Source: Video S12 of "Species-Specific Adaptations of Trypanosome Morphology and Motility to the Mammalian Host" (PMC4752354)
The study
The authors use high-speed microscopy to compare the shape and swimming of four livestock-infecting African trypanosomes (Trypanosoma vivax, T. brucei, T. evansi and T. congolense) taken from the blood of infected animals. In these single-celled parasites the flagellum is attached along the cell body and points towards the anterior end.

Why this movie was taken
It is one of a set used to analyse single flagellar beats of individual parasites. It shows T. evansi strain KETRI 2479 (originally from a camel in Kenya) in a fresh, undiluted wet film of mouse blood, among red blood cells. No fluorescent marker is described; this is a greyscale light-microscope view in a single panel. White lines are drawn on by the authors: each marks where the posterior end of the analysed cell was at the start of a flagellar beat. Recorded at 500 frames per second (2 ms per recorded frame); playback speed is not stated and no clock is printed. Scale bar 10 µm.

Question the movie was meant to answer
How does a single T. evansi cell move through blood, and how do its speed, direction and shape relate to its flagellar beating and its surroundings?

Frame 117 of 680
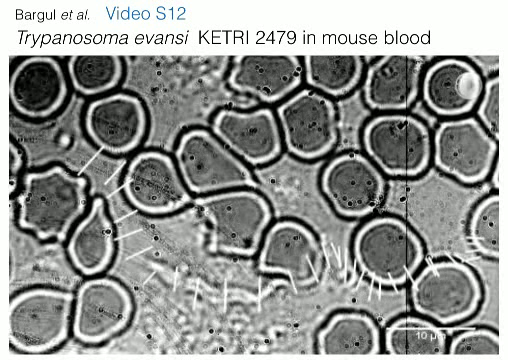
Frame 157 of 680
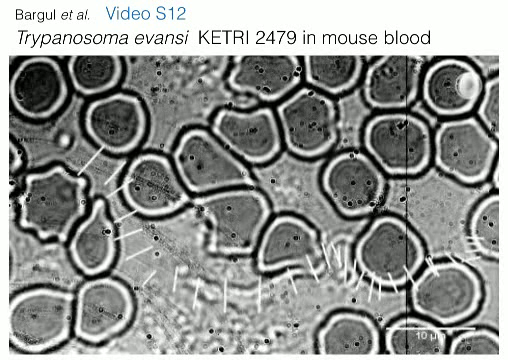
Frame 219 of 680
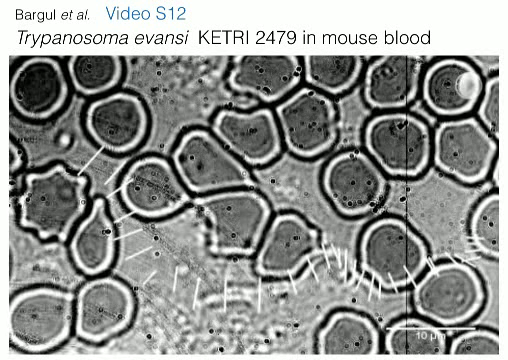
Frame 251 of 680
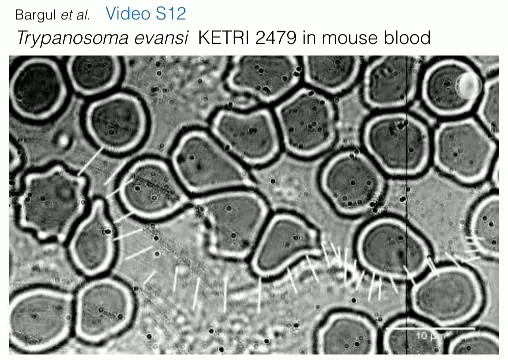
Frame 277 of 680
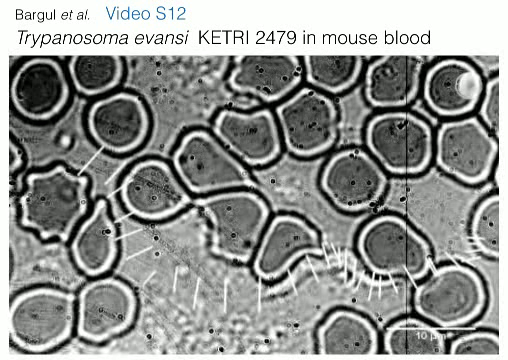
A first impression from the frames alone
Speed follows what the front is doing rather than where most of the body or the rear lies. Frames: the rear stops in free plasma while the front is hooked (about 175-225). It reaches its fastest stretch, about 80-90 µm/s, while the front slides under the round cell and wedges the junction (251-291). It slows to roughly 27 µm/s once the front bends against the cell beyond the junction (371-429). Known: bends that start at the tip pull the cell. Inference: the anterior third may set net speed almost alone, with the stiffer rear acting as passive load. Drag on the body in the junction is an alternative for the later slowing, but not for the halt in open plasma.

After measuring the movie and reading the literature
Swimming parasite's pause and slowing, already reported
In one filmed blood parasite, a pause in open fluid came shortly after its front end folded and stalled, and it later slowed among red blood cells, both already reported by the authors; touching cells with its front went with fast swimming at some times and slow swimming at others.

This is one cell with one halt and one slowing. The test the claim needs, contact at front, middle and rear across many cells, was not run. My tests of wave direction and automatic contact failed.

What is seen. The rear stops in open plasma at file frames 180-220 and drifts slightly backward at 201-221. Before that, the front folds into a hairpin between two red cells; by about 187 it is re-aimed. After about frame 342 the cell is slow for 17 beats.

The claim's speeds assume 2 ms per file frame. White-mark gaps match the authors' plotted displacements (r = 0.986), and their 2264 ms spans about 664 moving frames, so each is about 3.4 ms. Corrected, the cell swims at about 40 um/s, halts, returns to 33-37, then falls mostly to 12-16. The fastest beat falls at frames 284-303.

For the claim: tip speed leads rear speed by 60-70 file frames, about 0.2 s (r = 0.85 before frame 342, 0.65 overall). The tracks are hand-read and mostly one stall drives this. A rear must follow its front, so this is order, not proof of control. Slowing also begins as the tip meets the right-hand cell, and speed does not recover once the rear clears the junction.

Against it: front contact, judged by eye, does not sort fast from slow. In the fast part, 9 contact beats average 40.8 um/s and 3 mostly free beats 38.3 (p = 0.93); 17 later contact beats average about 15. Over all beats, contact beats are slower (23.6 against 38.3, p = 0.08), but with only three free beats and all body regions among cells later on, front and rear cannot be separated.

The source paper already covers this cell. It scores the halt as beat 8, an incomplete base-to-tip wave that slowed the cell and reoriented its tip, and attributes the slowing to packed erythrocytes. By my alignment beat 8 spans frames 147-220. Reversal rests on the authors' scoring; my failed direction index leaned the other way. A red cell may have triggered it (inference).

The mechanical idea is also in print: a 2025 simulation assigns most propulsion to the anterior half of the flagellum, and obstacles are known to change T. brucei speed and beat direction. What remains is the untested front-versus-rear comparison. Three sister movies were viewed, none scored.

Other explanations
A. The front alone sets speed (the claim). For: tip speed leads rear speed, best at a lag of 60-70 file frames (about 0.2 s), r = 0.85 before frame 342 and 0.65 over all frames. This rests on hand-read tracks and mostly on one stall, and a rear must eventually follow its front, so it shows order, not sole control. The slowing begins as the tip meets the right-hand cell (frames 320-345). Speed stays at 11 um/s (5 beats, 26-30) after the rear clears the junction. Front-contact beats average 23.6 um/s against 38.3 for the 3 mostly free beats (p = 0.08). Against: within the fast part, 9 front-contact beats average 40.8 against 38.3 for the 3 free ones (p = 0.93); 17 later beats, also with front contact, average about 15. So contact alone, judged by eye, does not separate fast from slow. About 20%.

B. Blockage of the tip by the round red cell caused the halt or triggered the reversal. For: the tip stalls at about 120-180 and the cell is dented at 155-199. Against: the authors score the beat as reversed; the rear kept moving during the early hook. About 30%; compatible with the main reading if it triggered the reversal.

C. Junction drag on the mid-body is the sole cause of the slowing. For: the body lies in the junction for much of it. Against: no recovery after the rear clears it. About 20%.

D. Tilt or rotation seen in projection. The authors warn of this for single beats; it is unlikely to explain 17 slow beats.

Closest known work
Nearest: PMC4752354 (source, opened): same cell, halt and slowing, with causes given. It also describes the tip steering the cell. It does not ask front versus rear.
PMC12136433 (opened, passages): simulated T. brucei; most propulsion comes from the half of the flagellum at the anterior end, and body deformation has a minor effect on it. Same mechanical idea; the passages read concern swimming in fluid, not collisions.
PMC3499580 (opened, passages): T. brucei; red-cell-sized obstacles speed cells up, denser ones make them reverse the beat. Same kind of effect; no front-rear comparison in the passages read.
PMC6759355 (abstract only): a fish trypanosome swimming in zebrafish blood and tissue.
What is left as new: only the untested comparison of front, middle and rear contact as predictors of speed.

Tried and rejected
Automatic tail tracking and whole-movie body cross-correlation: unreliable; even at frames 177-189 the texture shift is unusable. Red-cell segmentation by thirds: missed cells and gave zeros for the rear and middle in nearly every beat. Its front score was negative over all beats (rho about -0.5, p about 0.005, which would favour front contact slowing the cell) and near zero within beats 1-13 or 14-30; not relied on. Fourier wave direction: failed its control. Lateral bend map: unreadable. Drift: at most about 1.3 px in the checks made, too small to explain these events. The first dozen or so file frames are frozen.

